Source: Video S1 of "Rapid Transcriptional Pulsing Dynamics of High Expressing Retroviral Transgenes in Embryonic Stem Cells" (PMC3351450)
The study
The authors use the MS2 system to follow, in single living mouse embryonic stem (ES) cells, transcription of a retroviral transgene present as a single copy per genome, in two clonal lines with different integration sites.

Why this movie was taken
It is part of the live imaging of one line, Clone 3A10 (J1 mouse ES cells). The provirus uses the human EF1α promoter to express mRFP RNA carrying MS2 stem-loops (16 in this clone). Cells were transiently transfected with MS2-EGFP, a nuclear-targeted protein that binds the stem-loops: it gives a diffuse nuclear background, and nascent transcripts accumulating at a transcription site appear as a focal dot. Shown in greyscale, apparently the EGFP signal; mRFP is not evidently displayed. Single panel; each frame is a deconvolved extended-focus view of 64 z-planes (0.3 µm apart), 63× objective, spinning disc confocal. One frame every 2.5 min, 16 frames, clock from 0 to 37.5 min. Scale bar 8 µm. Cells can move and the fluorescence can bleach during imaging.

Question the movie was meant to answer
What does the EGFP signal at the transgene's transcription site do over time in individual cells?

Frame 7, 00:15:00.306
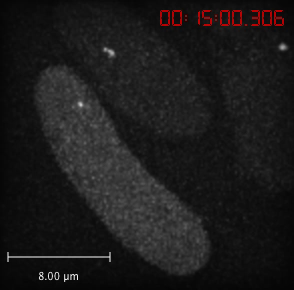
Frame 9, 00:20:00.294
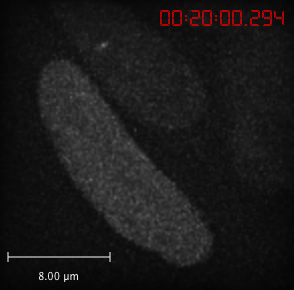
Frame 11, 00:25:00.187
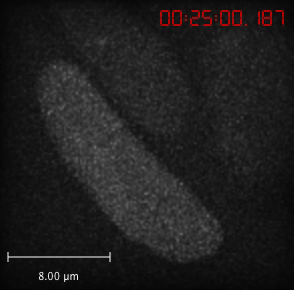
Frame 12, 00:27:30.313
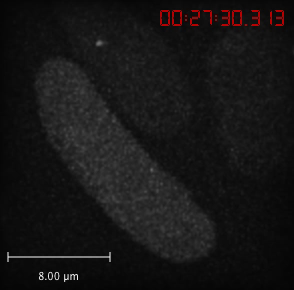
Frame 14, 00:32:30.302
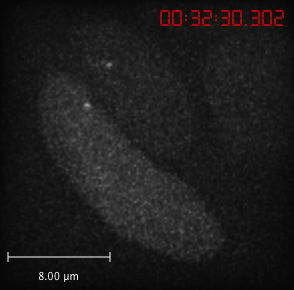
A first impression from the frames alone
One locus loses its detectable RNA load for about 7.5 min and then refills. Frames: the focus weakens at 17.5 min, is at or below the nuclear grain from 20 to 27.5 min, returns as a streak at 30 min and is compact and bright at 32.5 min, about 3.5 µm from the same tip. Bleaching cannot restore signal, and the neighbour's resolved foci at 22.5 min and bright focus at 27.5 min argue against field-wide defocus. Inference: initiation paused or became rare and then resumed. This bears directly on the movie's question, so it is important but not unexpected. One gap in one cell cannot define burst timing.

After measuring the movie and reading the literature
A gene's RNA spot vanishes, then returns
In one mouse stem-cell nucleus the bright spot marking RNA made from an inserted gene falls below detection in four images in a row (20 to 27.5 minutes) and then reappears in the same region, an event that the source paper itself shows and plots.

RNA made from the inserted gene gathers green MS2-EGFP into a dot, so the dot reports how much new RNA sits there. In the one elongated nucleus the dot is clear through 17.5 min, at 9 to 17 times the nuclear grain. In four frames (20, 22.5, 25 and 27.5 min) no dot stands out. A faint streak returns at 30 min and a compact dot at 32.5 min, about 3 to 4 um from the same tip as before. The observation is right. The true gap lies between 7.5 and 12.5 min.

What cannot be tested comes first. There are no raw stacks, DNA tag or inhibitor, so the cause of the loss is inferred. Artificial dots show that about half of the normal RNA load could remain unseen. A pause in initiation is plausible, but pausing, slower elongation or faster release would look the same.

The first reader used the neighbouring cell as proof against field-wide loss. That neighbour's dots also dim. I therefore scaled an artificial dot by the neighbour's own loss in each frame. At 20 and 27.5 min such a dot should still stand out, yet none of 300 trials was as dark as the real image. At 25 min shared dimming alone would hide it, and at 22.5 min it might. Thus the two ends of the gap support a real local loss, while the middle is uninformative. The test assumes equal loss in both cells. Bleaching is steady and cannot bring a dot back, and nuclear edges stay sharp as the gap begins. I put a real local loss at about 80%, and a loss unbroken through all four frames at about 60%.

Two of three other movies show a lost and regained dot. In S4 it falls to grain level for about two minutes and returns as a doublet, although some of these frames look soft. In S2, from the other clone, the gap is longer with brief blips, and identity across it is less certain. S3 is not suited to the test.

The paper fully reports this event. Figure 4A shows this cell without arrows at 20-27.5 min, and Figure 4B plots the fall, the OFF call and the recovery. It counts discontinuous transcription in 13% of 60 cells of this clone and shows gaps in the other clone. Another MS2 study reports gaps of minutes to hours. What remains is a caution: the neighbour's simultaneous dip, unmentioned in the passages read.

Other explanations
1. Shared loss of contrast (axial shift, acquisition, deconvolution) explains the entire gap: about 10%. For: neighbour falls to 0.37-0.56 of its early mean by aperture; frame 11 fits fully and frame 10 is not excluded. Against: frames 9 and 12. The test assumes that both cells lose contrast equally; a tilt or cell-specific axial shift would escape it.
2. The focus alone left the imaged volume or blurred axially: about 6%. For: the nucleus moves and changes shape. Against: 64 planes at 0.3 um, and the diffuse nucleus stays visible. Untested without stacks.
3. Returning spot is another object: about 3%. Single-copy provirus and matching position argue against; no DNA tag.
4. Bleaching alone: <1%, cannot restore signal.
Not a rival but an added possibility: real coordinated dimming of two cells; one pair, one event, so not testable. The right-edge focus is unusable as a third control because it lies at the border.

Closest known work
Nearest: PMC3351450 (the source, opened): same cell, frames and reading. Left over: only an injected-spot detection limit and the neighbour's dip.
PMC4974459 (opened, find passages): MS2 imaging of HIV-1 and POLR2A reporters; non-permissive periods with 9 and 34 min lifetimes in a TATA mutant, POLR2A about 30 min on and 20 min off. Same kind of gap; different promoters and cells, and calibrated sensitivity.
PMC10153294 and PMC9768169: not opened, search results only (bursting in fly embryos; Nanog in mouse ES cells).

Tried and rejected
Otsu mask merged nuclei from frame 10, replaced in a check. Bleaching, duplicate frames and steady blur rejected as full explanations. Right-edge focus rejected as a control. Global brightest-spot traces of S2-S4 do not follow one locus, so the locus was followed with a local window. Shared dimming tested directly: rejected as sole cause for frames 9 and 12, not for 10 and 11. A search for coordinated sister-chromatid bursting gave only the source as relevant.

